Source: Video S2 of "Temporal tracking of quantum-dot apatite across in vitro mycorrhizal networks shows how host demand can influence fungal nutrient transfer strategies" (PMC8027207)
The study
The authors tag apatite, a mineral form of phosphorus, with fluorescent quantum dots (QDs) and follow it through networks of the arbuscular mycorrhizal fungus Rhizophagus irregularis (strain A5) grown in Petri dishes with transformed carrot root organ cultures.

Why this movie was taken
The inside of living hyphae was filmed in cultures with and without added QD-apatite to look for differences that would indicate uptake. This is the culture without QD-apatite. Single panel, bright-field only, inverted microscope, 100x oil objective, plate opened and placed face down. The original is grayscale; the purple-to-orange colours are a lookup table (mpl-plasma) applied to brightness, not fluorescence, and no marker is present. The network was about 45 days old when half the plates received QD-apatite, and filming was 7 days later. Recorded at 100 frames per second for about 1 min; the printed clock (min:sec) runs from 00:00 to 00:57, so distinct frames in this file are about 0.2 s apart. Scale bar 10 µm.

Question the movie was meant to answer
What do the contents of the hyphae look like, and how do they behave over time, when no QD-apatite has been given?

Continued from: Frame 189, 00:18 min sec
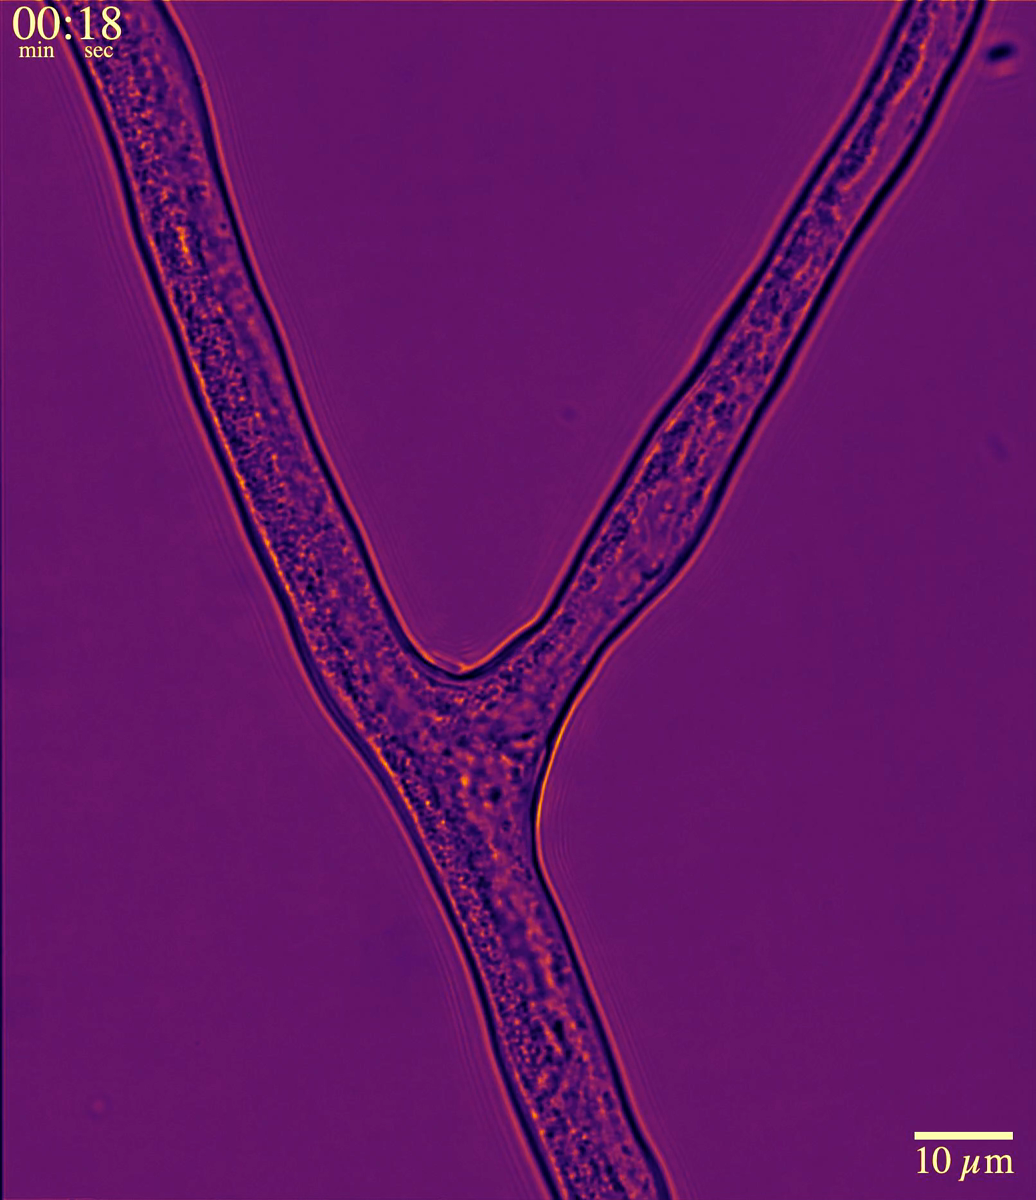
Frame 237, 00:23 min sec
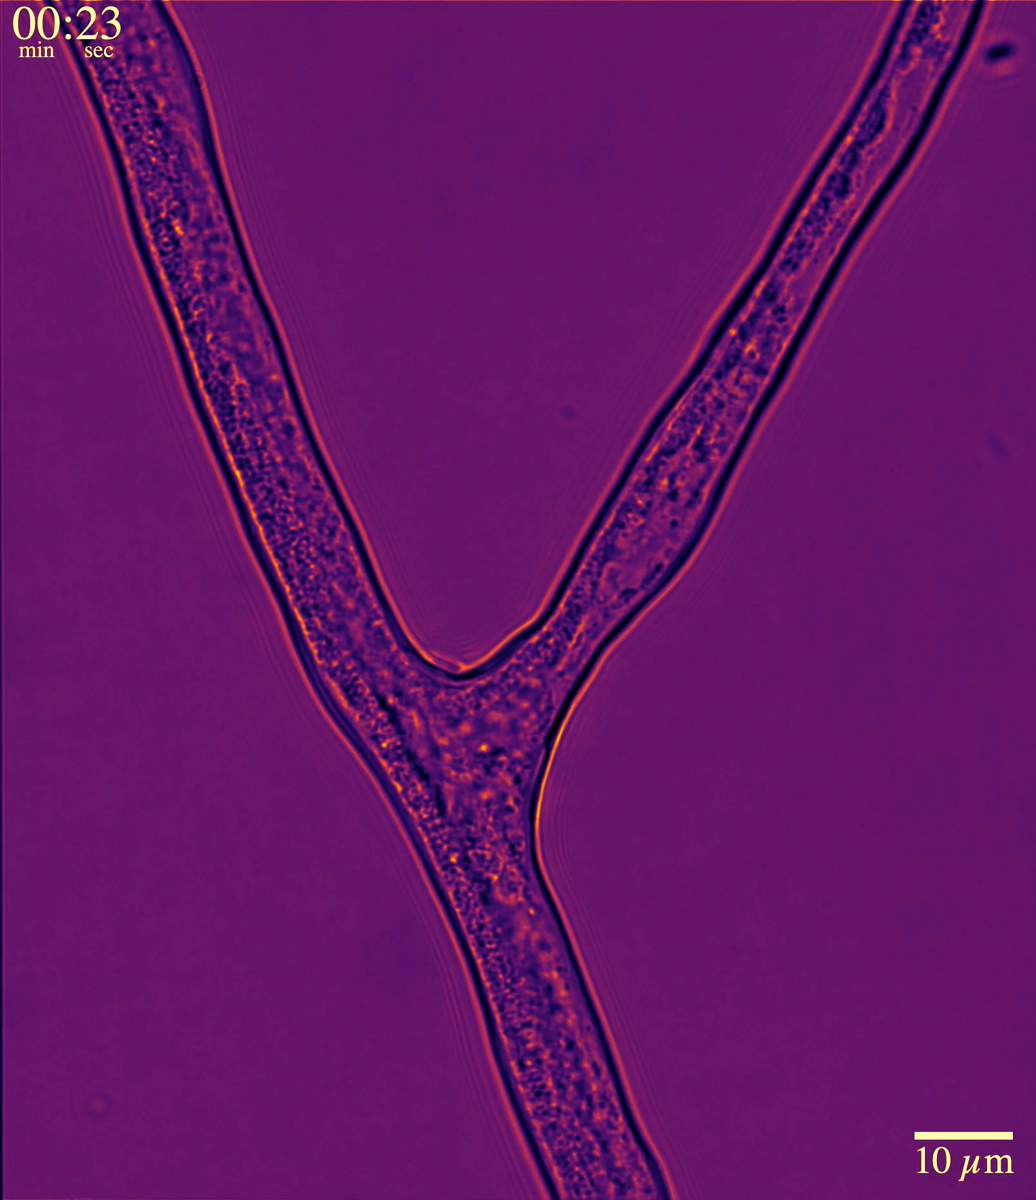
The left branch keeps delivering cargo toward the fork: its refractile cluster travels on throughout this interval at about 3.4 µm/s, so one body has now been carried over 20 µm without pausing. The near-constant speed argues for sustained transport rather than a brief surge, though motors and bulk flow both still fit. The clearer strip beside this lane holds coarser, mottled bodies and also runs mostly toward the fork, but near the inner wall small bodies slip the other way at roughly 1–4 µm/s. The left branch is therefore bidirectional too, with its return traffic thin and confined to the inner side.

In the trunk, another body on the right-branch side approaches the fork, slows and turns back. The dark seam re-forms over the last two to three seconds where the packed lane, at about 3.4 µm/s, slides past the nearly still core.

The right branch's inner column keeps moving away from the fork, while the lower border of the clear outer strip advances toward it at about 1 µm/s. The lens is slipping out of the swelling's lower end, where a pale tongue now reaches toward the fork.

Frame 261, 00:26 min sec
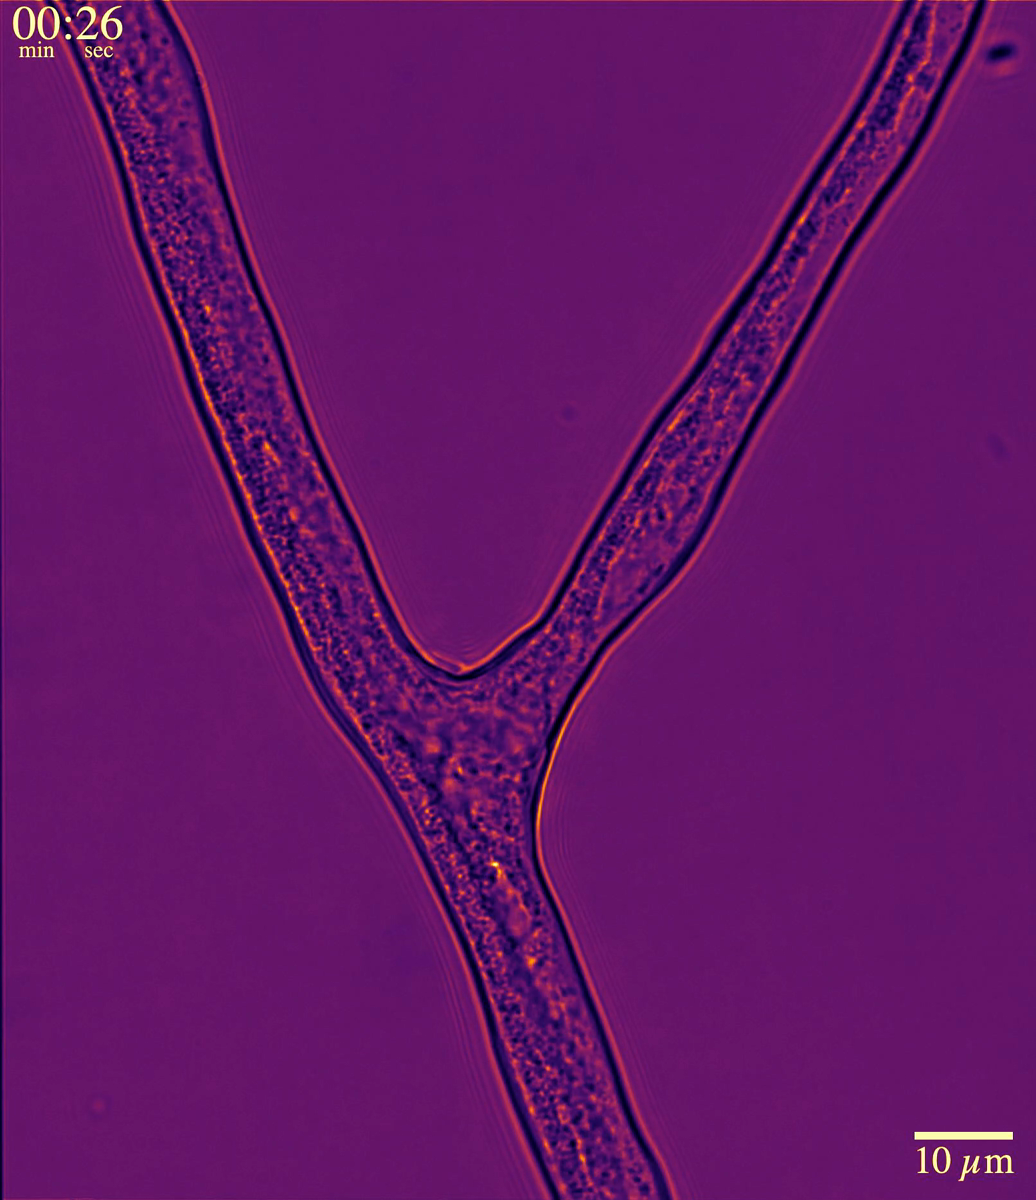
The trunk now carries outgoing cargo on both sides. Along its right-branch side, where bodies had been slow or heading toward the fork, fine granules near the fork now leave it at about 2.5 µm/s, beside the packed lane's 3.5 µm/s. Between these two lanes, a refractile spot and adjoining rounded, clear bodies, probably vacuoles, move well below 1 µm/s while the granules on either flank are replaced. They are probably caught in slow cytoplasm that extends from the fork's core. The new lane may be fed by granules passing above or below that core, which this single plane cannot show.

The left branch still sends cargo toward the fork: a second refractile body, at the border between the packed lane and the clearer strip, advances at about 3.4 µm/s, matching the earlier cluster. The dark seam becomes clearest farther into the trunk, ending near the slow bodies, as expected of an interface between speeds.

In the right branch, fine granules replace most of the coarse column, still moving away from the fork at 3.2–3.6 µm/s. The clear outer strip creeps toward the fork, and little of the lens remains in the swelling.

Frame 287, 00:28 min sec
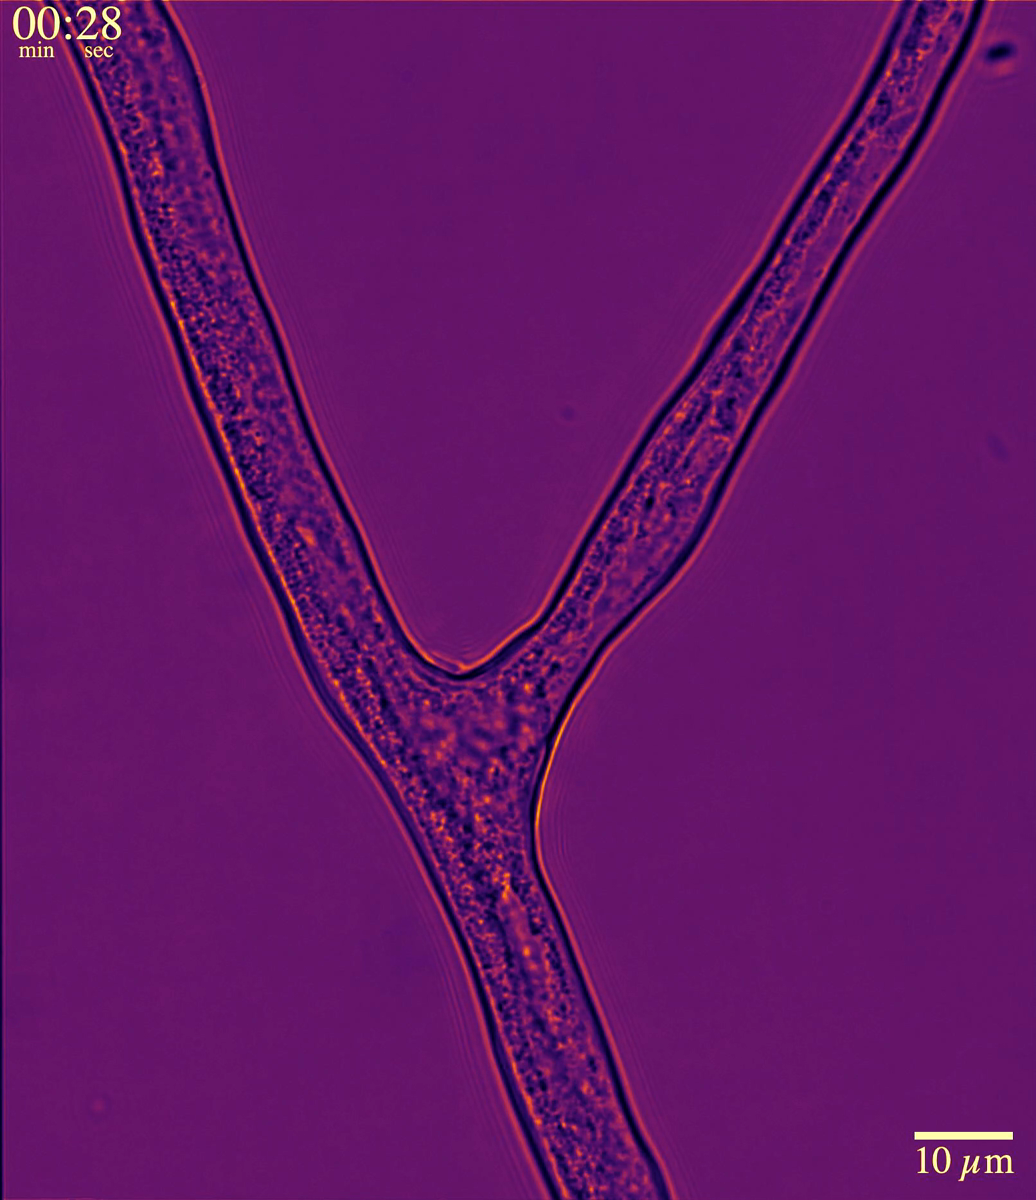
The trunk slowly carries off a body caught between its two faster lanes: the refractile spot just below the fork creeps about 2.5–3 µm away from it over this interval. At about 1 µm/s it lags behind the outer-wall lane at 3.3 µm/s and the right-branch-side lane at 2.4–2.7 µm/s. Slow cytoplasm dragged along by both neighbours would explain this, although intermittent motor-driven transport would also fit. The pale bodies beside it now form a longer strip, perhaps vacuoles stretching in the shear, though other vacuoles may have replaced them.

The left branch still feeds the fork: the refractile body at the lane border arrives some 9 µm nearer the junction, having kept its speed of about 3.4 µm/s throughout. The fork's centre stays coarsely mottled while fine granules skirt it, some passing beneath the crotch into the right branch. The seam fragments again.

In the right branch, the inner column tightens against the wall and moves away from the fork at about 3.2 µm/s. Coarse bodies following the lens now occupy its upper end, creeping toward the fork at about 0.8 µm/s, and only its trailing part is still distinct.

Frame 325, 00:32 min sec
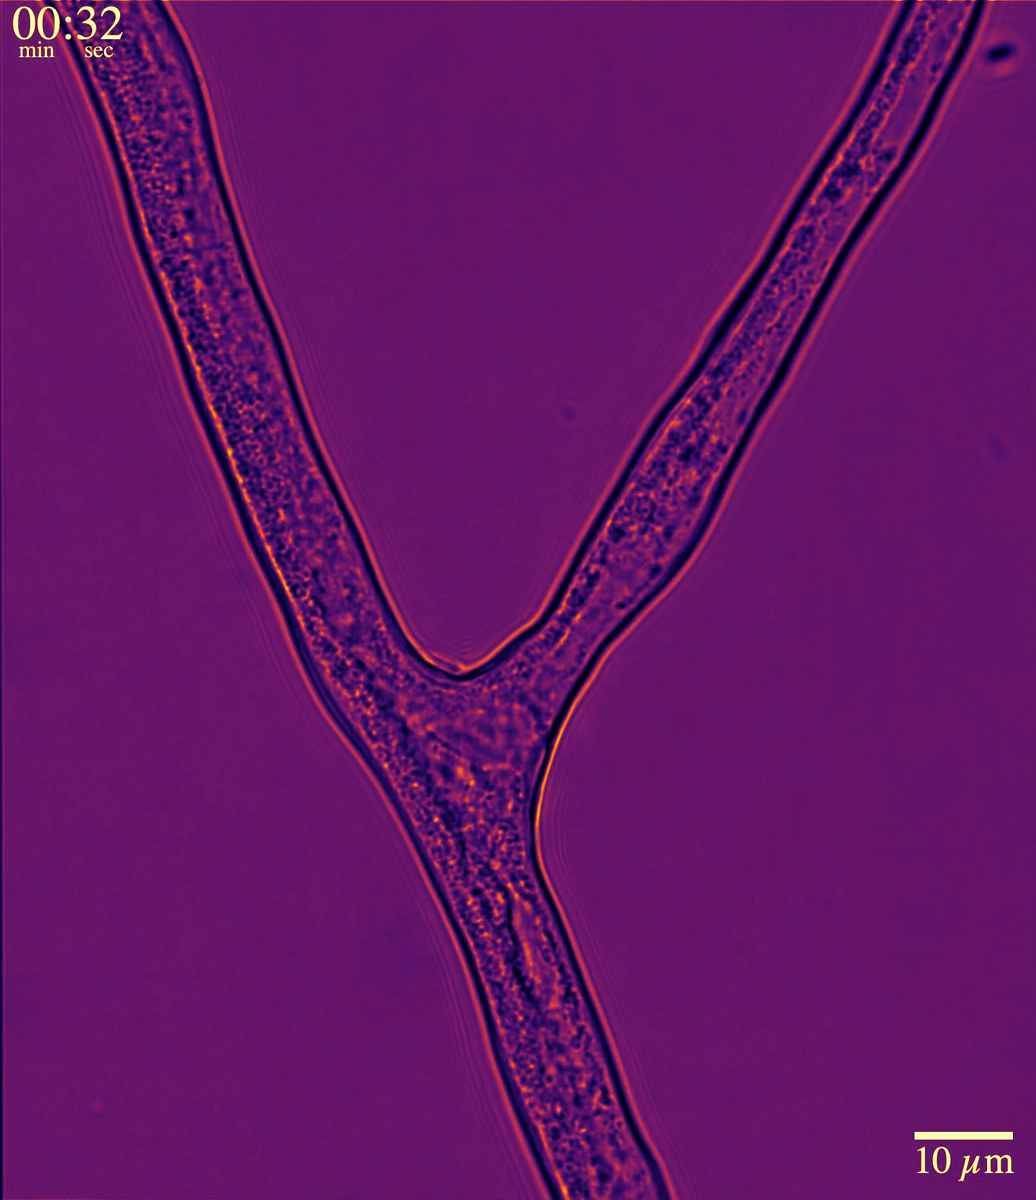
The fork's slow core has changed its contents while traffic continues around it. The coarse mottling gives way over the first two seconds to a smoother, organelle-poor zone on the right-branch side, which then lasts about two more seconds. Fine granules still turn beneath the crotch into the right branch and run along the outer-wall lane into the trunk at about 3.5 µm/s. The organelle-poor contents that drifted out of the swelling may have reached the core, though I cannot follow them across; a vacuole would also fit, but no bounding membrane is resolved.

Just inside the trunk, a pale, elongated body now has a crisp dark border about 12 µm long facing the packed lane. It lies where the pale strip was, between lanes leaving the fork at about 3 µm/s on either side, so it is possibly a tubular vacuole lingering in slow cytoplasm, though replacement cannot be excluded.

In the upper right branch, a clump of coarse bodies arrives in the outer strip, creeping toward the fork at about 1 µm/s, while the strip ahead of it stays clear. This lane thus carries large organelles and organelle-poor stretches in turn, against the 3.4 µm/s stream along the inner side.

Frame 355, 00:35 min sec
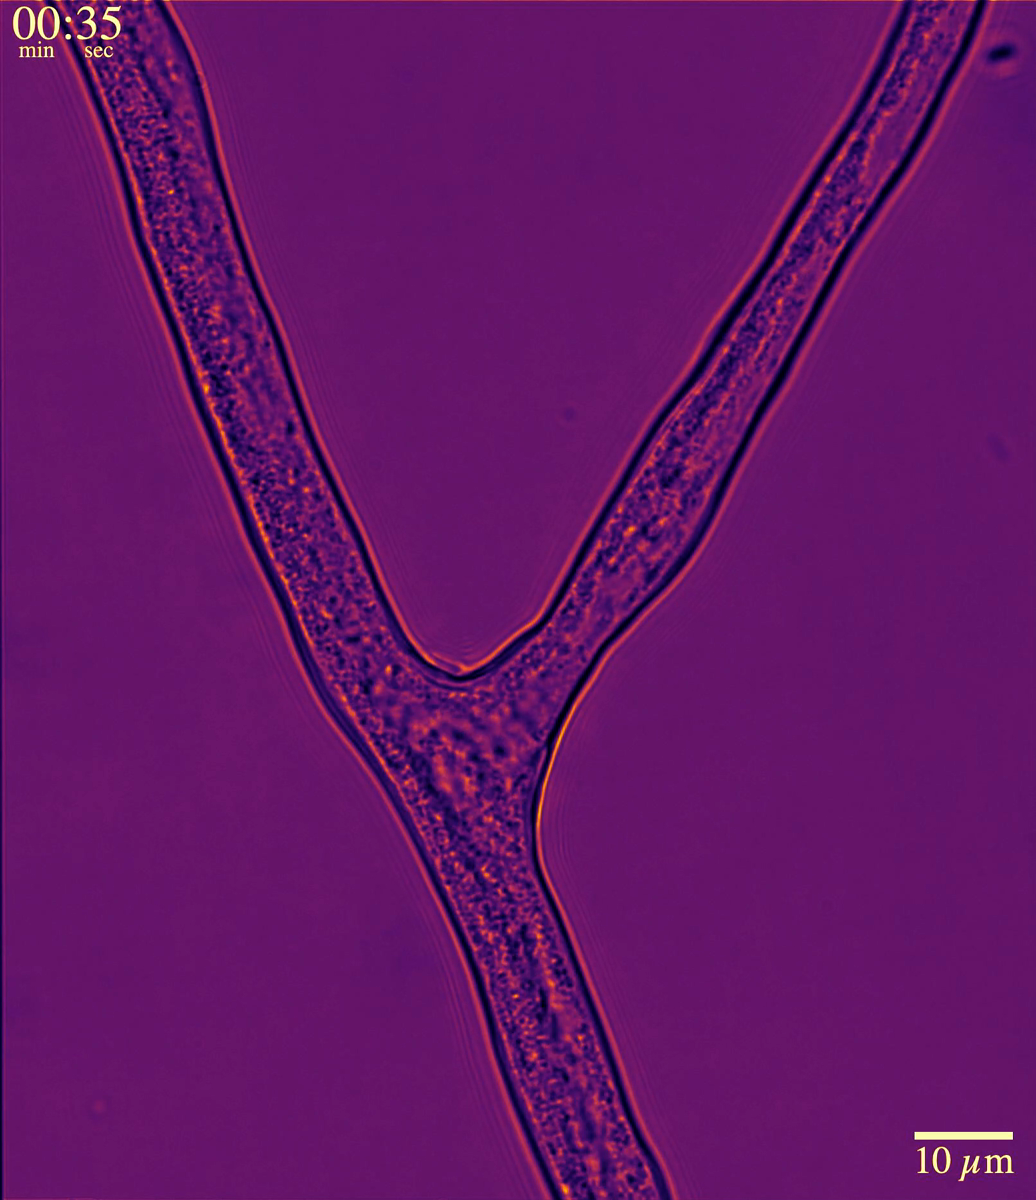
The fork's core has refilled with organelles, so its organelle-poor zone was a transient state. Over about two and a half seconds, coarse mottling returns on the right-branch side while fine granules keep skirting the crotch and the outer wall. This favours a passing pocket of organelle-poor cytoplasm over a stable vacuole, though a vacuole moving out of focus could look similar. The dark seam beside the packed lane briefly re-forms, then breaks up again, as expected of a boundary made visible only by the cargo along it.

In the trunk, the pale body's long, crisp border is gone. A shorter dark streak with a pale strip beside it lies a few micrometres farther from the fork, so the body was probably carried slowly onward and deformed, but I cannot confirm its identity. Outgoing granules now move at about 3 µm/s along both walls.

In the right branch, the coarse clump has crept on toward the fork, and clear cytoplasm follows behind it. The inner lane runs the other way at about 3.5 µm/s with finer granules. Coarse bodies of an earlier group now fill most of the swelling where the lens used to be.

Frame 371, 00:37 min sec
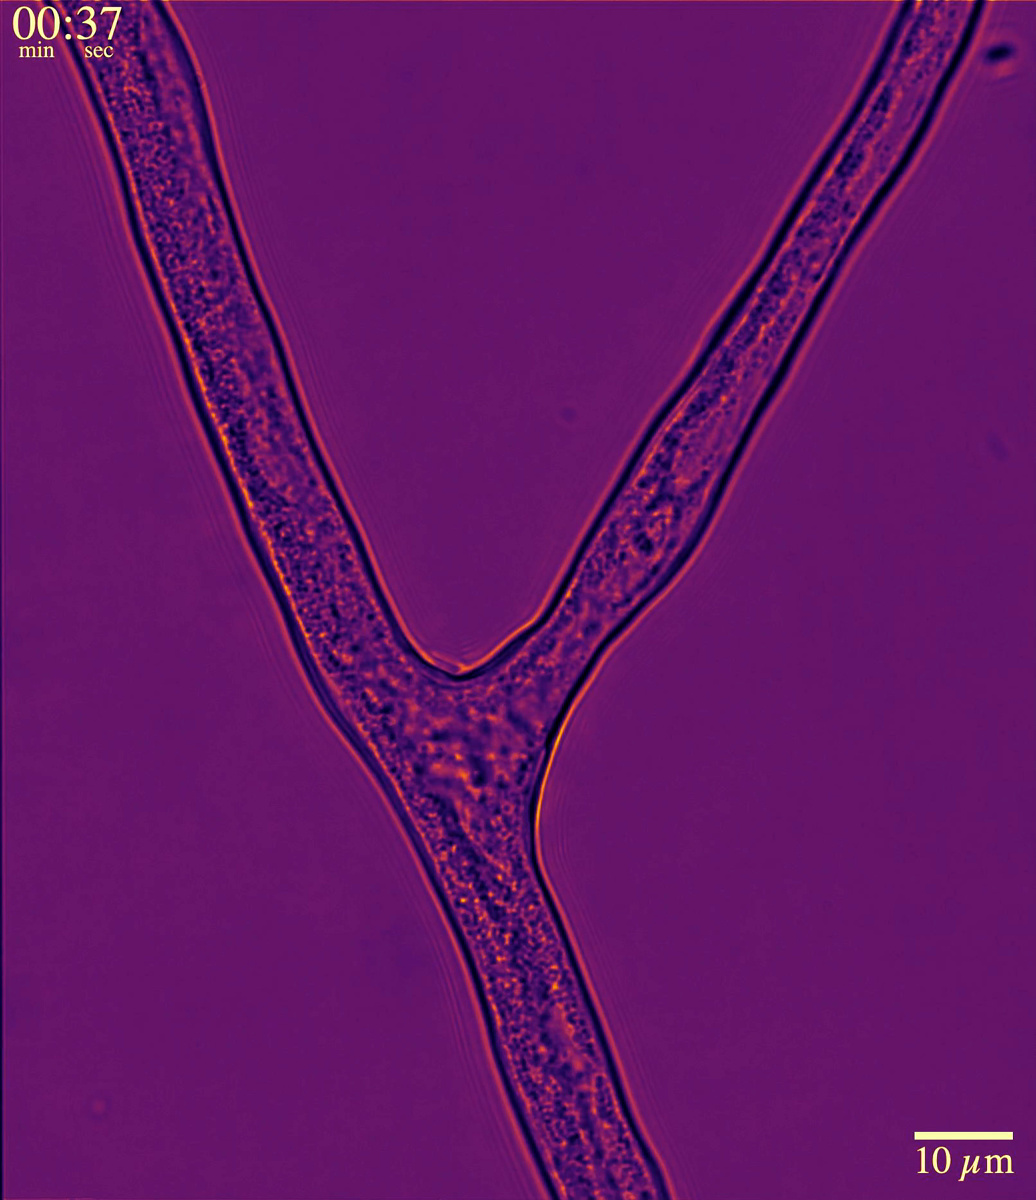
The hypha keeps streaming, and the fork's core stays full of organelles for about two more seconds, so its refilling was not a momentary surge. Coarse mottling there rearranges slowly, while finer granules pass along the outer wall and beneath the crotch. Dark streaks slant from the core's lower edge into the trunk, where cytoplasm is already leaving at about 3 µm/s. Cargo is probably being drawn out along this steep change in speed.

In the right branch, coarse dark bodies bunch into a clump in the swelling, with a paler pocket just above. They have come down the outer side from farther up the branch and still creep toward the fork at 0.8–1 µm/s. The inner stream passes them in the other direction at about 3.4 µm/s and narrows where they bulge. The swelling therefore holds successive contents of this slow lane rather than one fixed vacuole.

In the left branch, the strip beside the packed lane also runs toward the fork at about 3.4 µm/s and carries a smooth, organelle-poor patch with it, so organelle-poor stretches travel in the fast lanes too.

